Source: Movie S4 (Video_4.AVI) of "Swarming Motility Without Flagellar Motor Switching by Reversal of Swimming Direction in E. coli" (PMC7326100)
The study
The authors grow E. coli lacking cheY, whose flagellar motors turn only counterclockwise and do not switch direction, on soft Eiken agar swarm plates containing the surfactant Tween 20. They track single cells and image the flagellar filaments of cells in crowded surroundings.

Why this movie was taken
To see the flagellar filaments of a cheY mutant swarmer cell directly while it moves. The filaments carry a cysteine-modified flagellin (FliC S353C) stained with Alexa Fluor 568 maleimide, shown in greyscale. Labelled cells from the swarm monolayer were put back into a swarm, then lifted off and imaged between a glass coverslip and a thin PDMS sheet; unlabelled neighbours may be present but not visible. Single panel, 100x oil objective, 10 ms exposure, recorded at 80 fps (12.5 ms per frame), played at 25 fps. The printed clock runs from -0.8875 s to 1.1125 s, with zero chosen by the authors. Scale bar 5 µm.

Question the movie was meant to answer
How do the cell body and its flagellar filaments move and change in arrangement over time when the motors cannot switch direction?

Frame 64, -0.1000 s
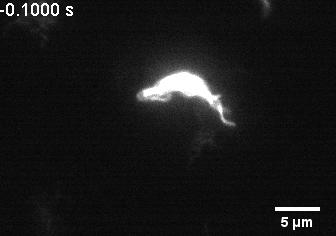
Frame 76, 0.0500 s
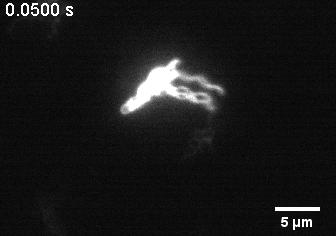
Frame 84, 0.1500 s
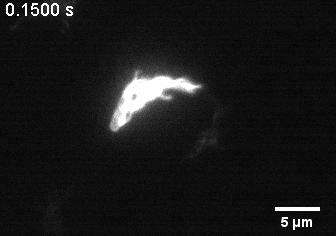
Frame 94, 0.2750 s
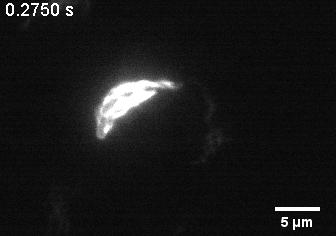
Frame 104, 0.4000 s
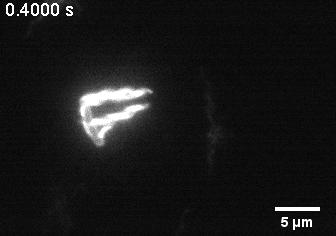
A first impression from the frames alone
A neighbour's filament appears to follow the bright cell's tail, then let go as the body turns broadside. Seen: the bright cell's path crosses the line of the neighbour's upper strand, which is hard to see while the cell is over it. From about 0.0750 s the strand reappears with its end curving toward the bright tail. Through 0.1375-0.3125 s its far end keeps leaning toward the receding tail tip, and by 0.3625 s it stands upright, no longer pointing at the tail. Known: filaments of normal form can intertwine when they touch, and nearby rotating helices also couple through flow. Inference: filaments of two cells may briefly entangle or drag on each other. A hold on the rear of the bundle could explain the tail-tip stall near 0-0.05 s and contribute to branch opening and the start of the flip, with release as the body goes broadside. The notes recorded proximity but not this following and release. Wake flow alone could give the same picture.

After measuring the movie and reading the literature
Neighbour's filament mostly uncovered, not clearly towed
A faint flagellar strand from one neighbouring bacterium seems to trail a bright cell's tail and let go, but most of this is the tail sliding off a strand it had hidden, and the strand's small shift towards the tail barely exceeds what it does when left alone.

What cannot be tested comes first: one colour in one plane cannot say whether the two cells' filaments touched. There is one event in one movie.

The strand is real. It runs from the weakly stained neighbour to the bright cell's tail without a resolvable gap in about frames 83-91, and a free end appears over 91-98. Its first reappearance differs from the description: at 78-80 it points right, and at 81-85 it is forked.

Most of the apparent following is uncovering. The exposed length grows from about 35 to 57 px as the tail leaves, towards a free length of 60-64 px. In frames 88-93 the strand is almost still while the tail moves on. Its lean, 41-59°, is near the mostly 36-40° it had before the bright cell arrived, and decays gradually.

One measurement goes the other way. In frames 83-88 the strand moves left at about half the tail's speed, while its own cell and an unrelated faint object drift right; in 94-99 it comes back. That is what a brief drag would give. But the same strand, far from the tail, moves left as fast in 3 of 55 windows and right as fast as the return in 17 of 55. The drag is possible, not shown.

The proposed consequence, a hold that stalls the tail and opens the bundle, fares worse. Branches part at frames 67-69, before the strand is seen at the tail tip, and the strand is not carried along while the cell passes over it. In S5, the only other swarmer flagella movie opened, the bundle opens with the nearest visible neighbour several µm away, although unlabelled cells may be there. The authors' mechanism, rolling of the bundle near a surface, needs no neighbour's filament.

S7 repeats the look: a faint strand in line with a bright tail at 66-70, separate at 71-72. It does not repeat the motion, because that strand keeps drifting left after separation, with no return.

The paper neither reports nor marks the strand; its figures crop neighbours away. Theory limits tangling within a cell (PMC7242426). Papers recalled as describing bundles between swarming cells could not be opened. I put overlap and own motion at about 50%, sliding contact at 30%, flow at 15% and a true hold at 4%. Two-colour imaging with depth, over many passing events, would decide.

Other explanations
1. Brief touching or lateral co-bundling with sliding, about 30%. For: no resolvable gap for about 9 frames; shift towards the tail in 83-88, then return; in-line look in S7. Against: the shift is only marginally unusual (3 of 55), the return is ordinary (17 of 55); the strand stops in 88-93 while still apparently joined; S7 shows no return.

2. Flow from the moving bundle, about 15%. For: explains a partial shift without contact and the rightward bend at 78-80. Against: the later end points against backward thrust, though lateral inflow could do it. No tracer.

3. Mechanical hold that stalls the tail and opens the bundle, about 4%. For: the rightmost tail point moves little (228 to 224 px, frames 66-76). Against: branches part at 67-69, before the strand is seen at the tail tip; while the cell passes over, the strand is not carried along with the head (160 to 120 px, frames 50-76; by eye); the knot moves away from the tail; in S5 (1 of 1) the bundle opens with the nearest visible neighbour several µm away, though unlabelled neighbours may be there.

4. Noise or frame splicing, below 1%: frame differences are even.

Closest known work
Nearest opened: PMC7326100, the same movies. It explains the bundle opening and flip by near-surface rolling around a jammed cell; it does not mention a neighbour's strand. Left as new: only a marginal shift of one strand, cause unknown.

PMC7242426 (opened in passages): geometry of tangling of helical filament pairs; says tangled bundles had not been reported and geometry limits tangling. Concerns filaments of one cell, so indirect.

PMC11623706 (opened in passages): spread bundles in isolated immobile swarmers where liquid is depleted; no neighbour filament contact found in the passages.

PMC3747275 (abstract only): unbundling from torque mismatch.

From memory, not opened: Turner 2010 (a check failed), Copeland 2010 on biarsenical dyes, recalled as describing bundles between cells (a check did not find it), Jones 2004 on Proteus rafts (a check did not find it). They suggest that such contact is known in kind; untested.

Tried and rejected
Threshold tip tracking lost the strand or took the right fork, so early tips were not used. The minimal-cost path to the tail bridges by construction; its frames 94-97 do not prove contact. Row-121 positions before frame 76 picked up glare or the tail. In S7, tail picks at frames 76-79 jump and were dropped. My first statement that the strand hardly moves throughout was too strong: it holds for 88-93, not 83-88. The null uses overlapping windows of one strand whose cell itself drifts, so its counts are a guide, not a P value. Searches for bundles between cells found none in the open collection.

